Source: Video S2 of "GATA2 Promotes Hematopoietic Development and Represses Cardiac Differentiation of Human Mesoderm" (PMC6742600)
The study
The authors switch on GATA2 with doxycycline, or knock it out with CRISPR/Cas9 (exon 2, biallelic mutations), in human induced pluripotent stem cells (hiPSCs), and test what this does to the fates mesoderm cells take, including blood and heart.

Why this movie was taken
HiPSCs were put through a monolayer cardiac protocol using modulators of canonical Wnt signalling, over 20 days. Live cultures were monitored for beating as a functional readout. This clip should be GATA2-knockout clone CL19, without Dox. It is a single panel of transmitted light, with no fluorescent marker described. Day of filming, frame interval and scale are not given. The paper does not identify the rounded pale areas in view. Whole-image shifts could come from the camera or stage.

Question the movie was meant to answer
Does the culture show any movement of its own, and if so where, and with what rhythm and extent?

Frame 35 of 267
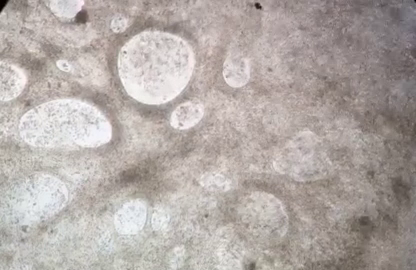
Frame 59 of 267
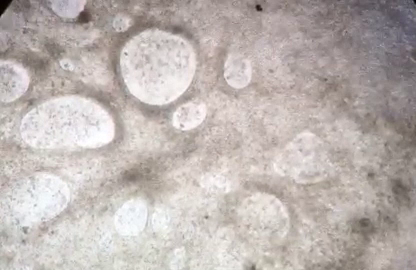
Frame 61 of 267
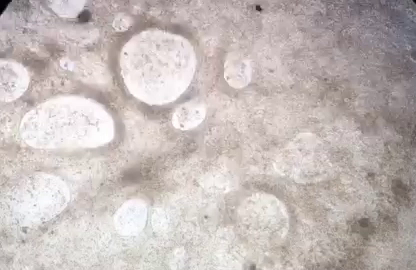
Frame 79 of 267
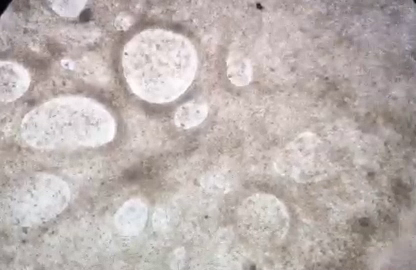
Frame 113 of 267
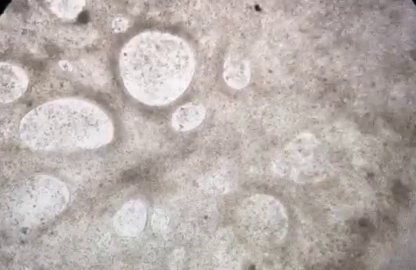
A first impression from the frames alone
Each beat is followed by a longer displacement in the opposite direction, with a plateau, as if a slower second region pulls back. Seen: after all four pulls (peaks near frames 17, 82, 146 and 211) the rims recoil past rest by roughly 40% of the pull and reach rest again only about 30 frames after the peak. In the fourth cycle the far position holds nearly still from about frame 222 to 233 before the return; the first cycle still shows the displaced shape at frame 35. Established: small-scale motion of a soft cell layer in fluid is normally heavily damped, so inertia should not carry it past rest, and a purely viscoelastic return should start at once without a hold. Inference: the fast pull (about 9 frames out and back to rest) and the slow opposite phase may be two cardiomyocyte populations of different contraction duration, fired once per cycle in fixed order. Part of the apparent recoil would then be active contraction, not relaxation.

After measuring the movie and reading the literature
Each quick pull is followed by a counter-pull
In one beating sheet of heart cells grown from GATA2-knockout stem cells, all four recorded beats show a quick pull followed by a slower movement past rest in roughly the opposite direction, which fits two parts of the sheet contracting with different time courses, though no activity marker was recorded to prove it.

Nothing in this movie reports calcium, voltage or force, so the cause of the second movement is inferred, not shown. What is shown is the movement itself. In 4 of 4 beats the sheet around the large clear areas is pulled up and right, returns, goes past rest in roughly the opposite direction and then settles. The first reader saw this correctly. After drift correction the largest area is pulled 4.6-4.8 px, then displaced 1.7-2.0 px the other way, 36-44%. Of 240 overlapping grid sites pulled by more than 1 px, 207 reverse in all four beats; a pre-beat control window gives none. Beats are 64.4-64.5 frames apart. Specks seen through the clear areas stay nearly still while adjacent sheet moves +6.3 then -4.6 px, which excludes stage or camera motion.

The 'plateau' needs softening: the slow phase is a rounded hump, above 85% of maximum for about 7-9 frames. For the largest area a hump beats two exponentials and a damped oscillation in every beat. For the sheet at upper left, however, a damped oscillation does as well or better, so passive recoil is unlikely but not excluded.

The outlines of the clear areas are the best guide to mechanism. In each of four beats the large and small areas shrink by 5-9% during the fast pull while the flat and lower-middle ones swell by 2-7%. In the slow phase the large area is back at rest, but the flat one is 8-10% and the lower-middle one 2-9% below rest. The lower-left oval follows only weakly. This fits a brief contraction above and a longer one at lower left (about 0.65). Loss of tone in the fast zone also predicts the slight lengthening seen there and stays open (0.17). Firing order and cell type cannot be read from these images.

In the other knockout clone 11 of 22 moving patches reverse by more than 30% in both beats and 11 do not. The Dox-treated movie shows no comparable beat. Without a beating wild-type movie, nothing ties this to GATA2.

The source paper says only that cells beat; Figure 6 plots markers, not motion. The nearest precedent is PMC9299844: multiphasic contraction of neighbouring areas that stretch one another on rigid plastic. What is left as new is a signed, zone-scale example repeated beat by beat. It also cautions that part of what looks like relaxation in such movies may be contraction elsewhere.

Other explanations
1. Fast zone relaxes below its resting tone; the lower left shortens passively. About 0.17. For: upper segments lengthen 0.7-1.2 px in the slow phase. Against: the large hole does not swell above rest in any of four beats (0.996-0.999) and the small hole does not either, while shortening is concentrated at lower left. Deciding test (calcium imaging or a cut) cannot be run.
2. Passive viscoelastic recoil or inertia. About 0.12. For: damped oscillation matches or beats the hump for the upper-left template and in beat 4 of the flat area; a passive network can change sign at a distance. Against: for the large area it is worse in 4 of 4 beats; no third swing of comparable size.
3. Tilt or out-of-plane bending as the main cause. About 0.05. Against: neighbouring holes change area in opposite senses. No depth data.
4. Camera, stage or compression. Under 0.01. Against: interior specks and right-hand field stay still.

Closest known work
Nearest: PMC9299844 (J Physiol 2021; passages opened). hiPSC-cardiomyocyte monolayers on rigid glass or plastic show multiphasic contraction; areas that seem to contract twice lie beside areas that contract once; starts are synchronous, durations differ locally, action potentials are uniform; a model has some cells shorten while neighbours are stretched, then roles reverse. Same: mutual stretching in one beat. Differs: unsigned movement measure (MUSCLEMOTION) and a cell-to-cell explanation. Left as new: a signed, beat-by-beat counter-displacement across much of one field, with opposite hole-area changes.
PMC7511828 (2020; passages opened): motion vectors in hiPSC-cardiomyocyte sheets; contraction order need not follow electrical order, a central region may be passively stretched, relaxation has fast and slow phases. Differs: slow phase read as relaxation.
PMC4700458 (2016; passages opened): distinct regions of short and long action potential in single clusters on a mm scale. No mechanics.
PMC10716988 (abstract only, not opened): early shortening then systolic rebound stretch in dyssynchronous hearts; organ-scale analogue.

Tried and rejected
Divergence maps: values inside clear areas are artefacts, since trackers lock onto specks that do not move with the sheet; replaced by rim outlines. Templates of the large and flat areas mix rim and interior, so they understate sheet motion. Onset of the slow zone: not resolvable, masked by stretch. A flat plateau: replaced by a rounded hump. First tracking of mmc5 and mmc7 failed late through drift; redone. Averaged hole areas were split by beat, which weakened the lower-left oval. Real times and speeds: no frame interval.

